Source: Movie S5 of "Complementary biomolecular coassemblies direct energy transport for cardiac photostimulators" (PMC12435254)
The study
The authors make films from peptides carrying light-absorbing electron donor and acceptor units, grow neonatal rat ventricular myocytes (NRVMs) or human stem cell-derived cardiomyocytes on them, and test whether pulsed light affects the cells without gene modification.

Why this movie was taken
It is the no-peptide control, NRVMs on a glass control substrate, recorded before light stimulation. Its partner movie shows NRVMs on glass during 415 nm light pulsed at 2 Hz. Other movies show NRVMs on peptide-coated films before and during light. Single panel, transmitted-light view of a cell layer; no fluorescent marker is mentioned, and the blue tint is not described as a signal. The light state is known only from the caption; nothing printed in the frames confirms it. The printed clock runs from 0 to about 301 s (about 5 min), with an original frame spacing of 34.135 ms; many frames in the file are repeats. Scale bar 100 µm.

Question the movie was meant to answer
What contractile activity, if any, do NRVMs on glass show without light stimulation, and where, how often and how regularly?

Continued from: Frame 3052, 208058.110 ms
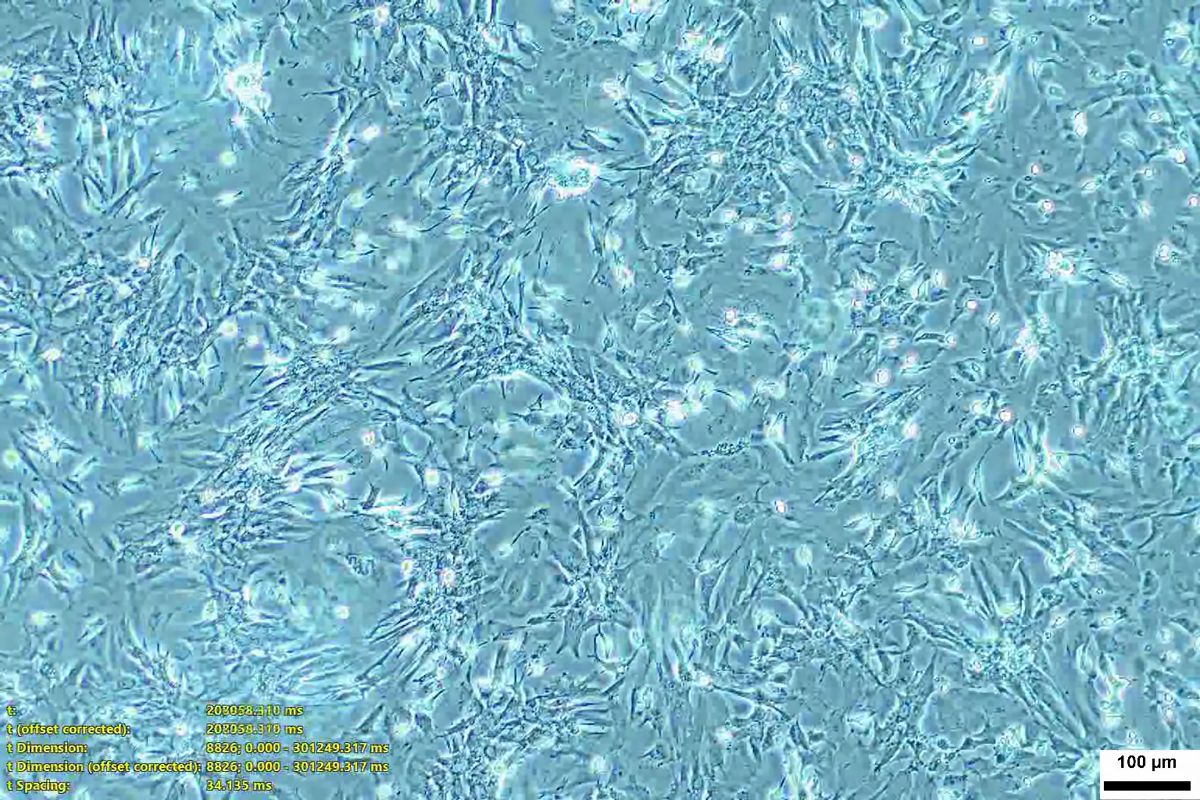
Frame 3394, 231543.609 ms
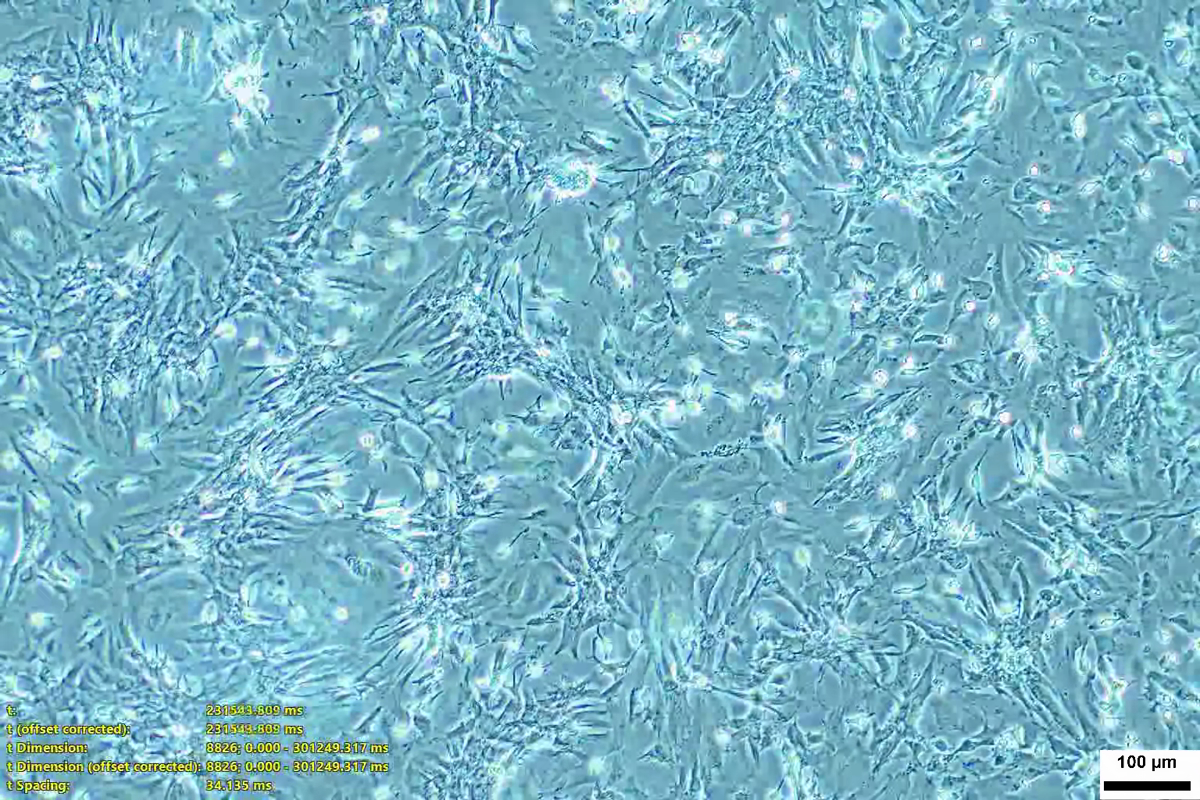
The main network wakes after nearly a minute at rest and begins a new burst. Both networks hold still from 208 s until about 229.3 s, when the main one contracts at roughly half its usual amplitude and re-lengthens within half a second. At about 230.9 s it shortens again, and at 231.5 s it is still drawn in: the central bundles, their star-shaped junction and clusters on several sides sit about 2–3 µm closer to their local centres. Loose bodies and the edge network barely move, so neither a stage shift nor a beat of the whole layer explains it. The convergent directions match the main network's earlier twitches, which points to active shortening after a calcium rise.

The second shortening has already lasted longer than the first. A prolonged calcium rise, a second beat arriving before relaxation, or beats too quick to separate in these views could each hold the cells short.

A small group at the border of the field, near the sparse area beside the peeled cluster, and the dense cluster next to it took part in the 229.3 s twitch and recovered. Since 230.9 s both have changed further, and the small group is brighter and more bunched. This may be contraction or the start of peeling; too little time has passed to say.

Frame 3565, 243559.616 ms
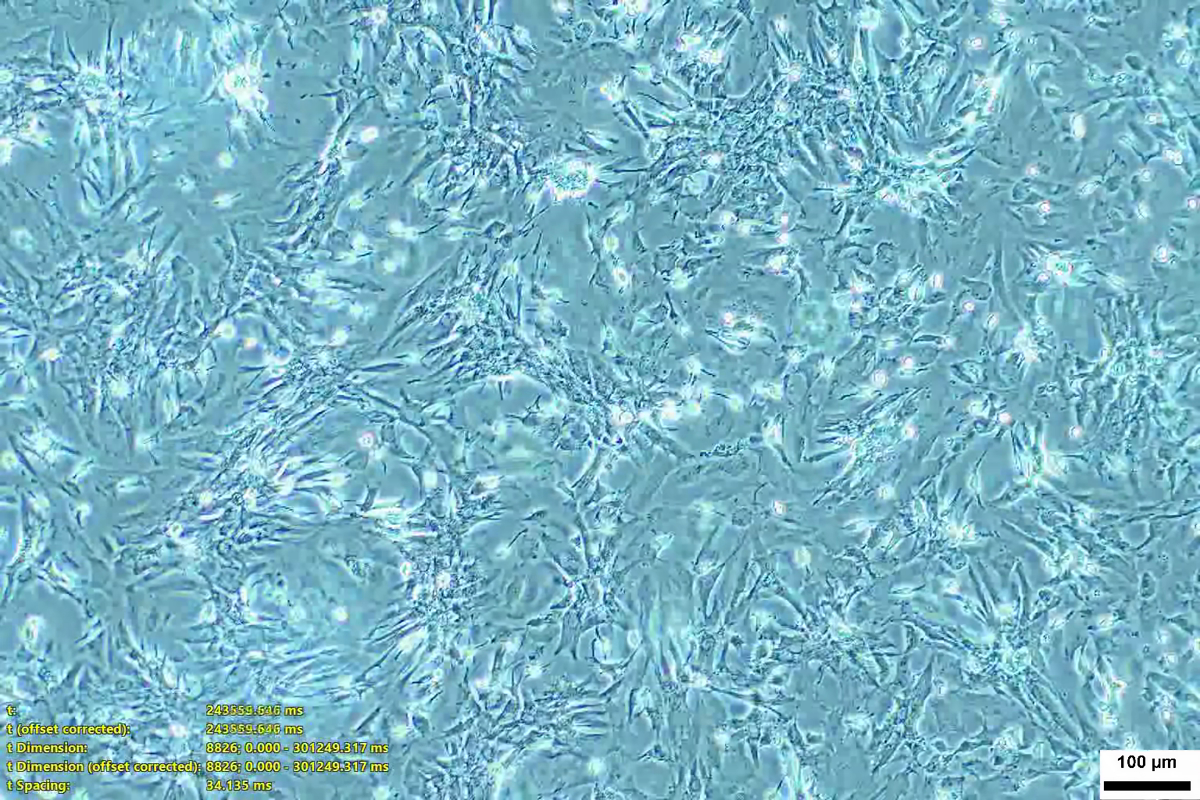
The main network stays contracted for about 4 s, to roughly 235 s, then partly relaxes and twitches at about 236.5, 238.2, 239.3 and 242.7 s. The edge network takes no part. The hold spans many separate bundles and junctions, so it is not just one peeling group; sustained calcium elevation, fused beats or beats too fast for views half a second apart could cause it. The return of the central bundles afterwards shows that this was active shortening and relaxation.

Two neighbouring groups do not come back. The small group at the border of the field, near the sparse area beside the first peeled cluster, bunches into a bright mass from about 231 s. After the 239.3 s twitch it slides away toward dense cells in 2–4 s, leaving dark specks on the ground it vacated. Over the same period the dense cluster next to it draws one edge inward, baring ground there by about 240 s. Both had recovered from the 229.3 s twitch, and both began to fail with the held contraction. Repeated or prolonged force through cell-cell junctions therefore probably overcame adhesions that one short beat left intact.

This is the second time that peeling has begun with a main-network contraction. The timing favours contraction as the trigger, although adhesion strength cannot be seen.

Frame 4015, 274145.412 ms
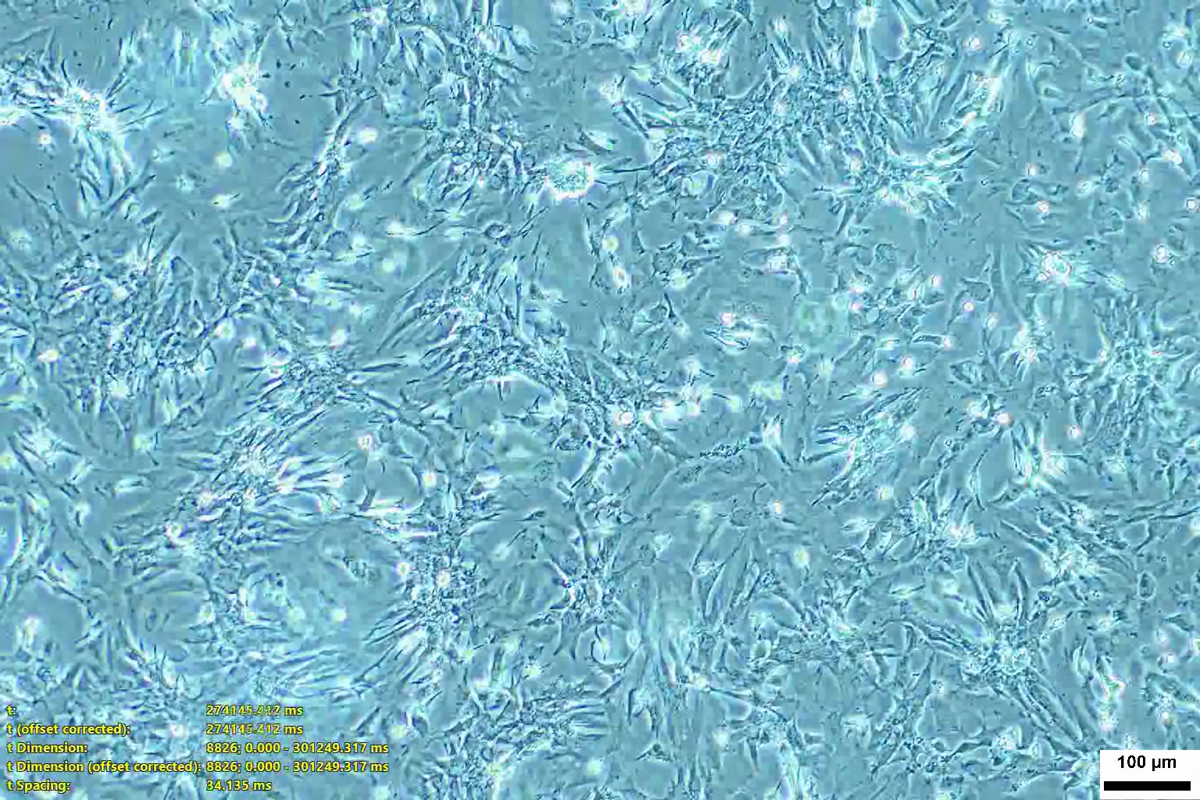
The edge network now bursts while the main network rests. It is drawn in from about 247.6 to 249.3 s with only partial relaxation, and again at about 252.0 s. A few clusters across the layer, on the far side of the main network, contract in the views at 247.6, 248.2 and 249.3 s and relax at 248.7 s while the edge cells stay partly short, so they may be a separate active patch. At about 253.6 s the main network contracts and the edge network moves weakly with it. Both are then quiet to 274 s.

The dense cluster whose edge had begun to lift keeps gathering. Its bared ground widens through this burst, and from about 254 to 274 s, with no further network beats, it tightens into a bright, star-shaped clump. Elongated cells still fan out from one side, probably its remaining anchors, while dark specks and a rounded body lie on vacated ground. Contraction may have started the failure, but its progress at rest means that standing actomyosin tension can carry it on, loading the next adhesions as each one breaks; calcium-overload contracture could contribute.

The first peeled cluster across the sparse gap stays compact, and other bundles return to their places after each beat.

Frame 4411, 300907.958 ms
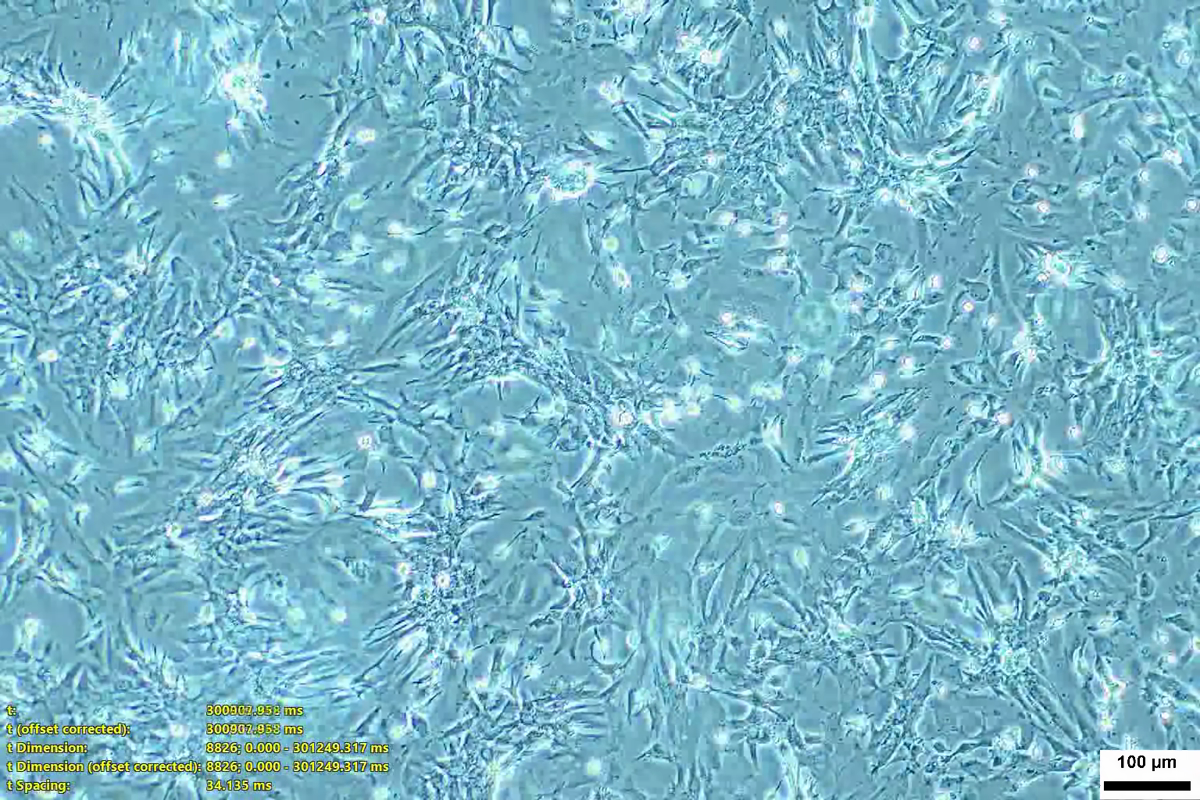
The layer stays sparsely active to the end. The edge network contracts once, at about 280.8 s, by up to about 4 µm and relaxes. Between about 291.6 and 294 s the main network stirs weakly. A few cells on one side move first, then the junction that twitched alone at 4.9 s draws in by about 2 µm at 292.1–292.7 and again at 293.7 s, with only small movements elsewhere. An impulse that dies out, or one that shortens few cells enough to see, would look like this.

The star-shaped clump stays compact, with elongated cells still fanning out from one side. Its retreat has slowed or stopped, probably because the remaining anchors and cell-cell junctions now balance a tension that fell as the cells shortened. The first peeled cluster also stays drawn in, with no visible respreading.

Across these 5 min the unlit layer therefore beats by itself, at least about 20 times in the edge network and 14 in the main one, in single twitches and short bursts separated by rests of up to a minute or two. It has no steady rhythm, and the two networks rarely beat together. Light-paced beats would have to be judged against this irregular background, and the lasting retractions should not be counted as beats.

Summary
Neonatal rat ventricular myocytes on glass form dense clusters joined by bundles of elongated cells. In other such cultures, spontaneous depolarisation admits calcium, myosin shortens the cells and gap junctions spread the beat, while adhesions to the substrate resist the pull. Here the unlit layer beats by itself, irregularly, in two largely independent networks. In each beat, cells draw toward local centres by about 2–4 µm and mostly re-lengthen within half a second. The edge network, along one border, beats singly or in bursts (58–75, 86–90 and 247–252 s). The main network, through the arched bundles and central junctions, beats at 29 and 35 s, from 162 to 172 s, and from 229 to 243 s, including a contraction held from about 231 to 235 s.

Some cells lose their grip. One group beside a sparse area starts to peel at the 29 s beat and is a compact clump by 57 s. From about 231 s, during the main network's held contraction, a group at the field's border and its dense neighbour begin to peel. The first leaves its ground by 243 s; the second becomes a star-shaped clump by 274 s. None re-lengthens.

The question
The movie answers it in good part. Without stated light, NRVMs on glass do contract: at least about 20 contractions in the edge network and 14 in the main network over 5 min, plus small local twitches (4.9 and about 292 s). Beating is irregular. Within bursts, contracted views recur about every 1–3 s (58 to 71 s in the edge network), but rests last up to about a minute in the edge network and two minutes in the main one. The networks move together only at 29 s and, with the edge network weaker, at 162 and 254 s. Views were about 0.55 s apart, so peak rate, beat duration and conduction direction are not resolved, and the counts are minima; long rests are reliable for full beats because recovery outlasts the gap between views. Weak or electrical-only activity could be missed. The lasting retractions (compare 0, 57 and 274 s) are not beats.

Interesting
1. Peeling twice begins with a main-network contraction (29 and 231 s), yet later stages continue at rest. Beats may break the first adhesions and standing tension the next; calcium-overload contracture could also contribute. Confidence is high for the timing, moderate for the cause. Blebbistatin, calcium imaging and a stronger adhesion coating would help separate these; lowering exposure would test imaging light. In the partner movie, which shows the same field under light, both clumps are still compact.

2. The two networks usually beat separately but sometimes share a beat. Thin bridges or non-muscle cells may conduct intermittently; in other work, cardiomyocyte networks joined by fibroblasts lose and regain synchrony (PMC3123623). Chance coincidence or passive pulling is possible too. Confidence is high for separate beating, low for its cause. Voltage or calcium mapping, then connexin-43, troponin and vimentin staining, could decide.

3. One junction twitches alone at 4.9 s, leads the 29 s beat by about half a second, and dominates the weak activity near 292 s. It may be a pacemaker site, but other main-network beats show different early movers. Confidence is low. Tracking every original 34 ms frame, and laser-ablating the junction, would test it.

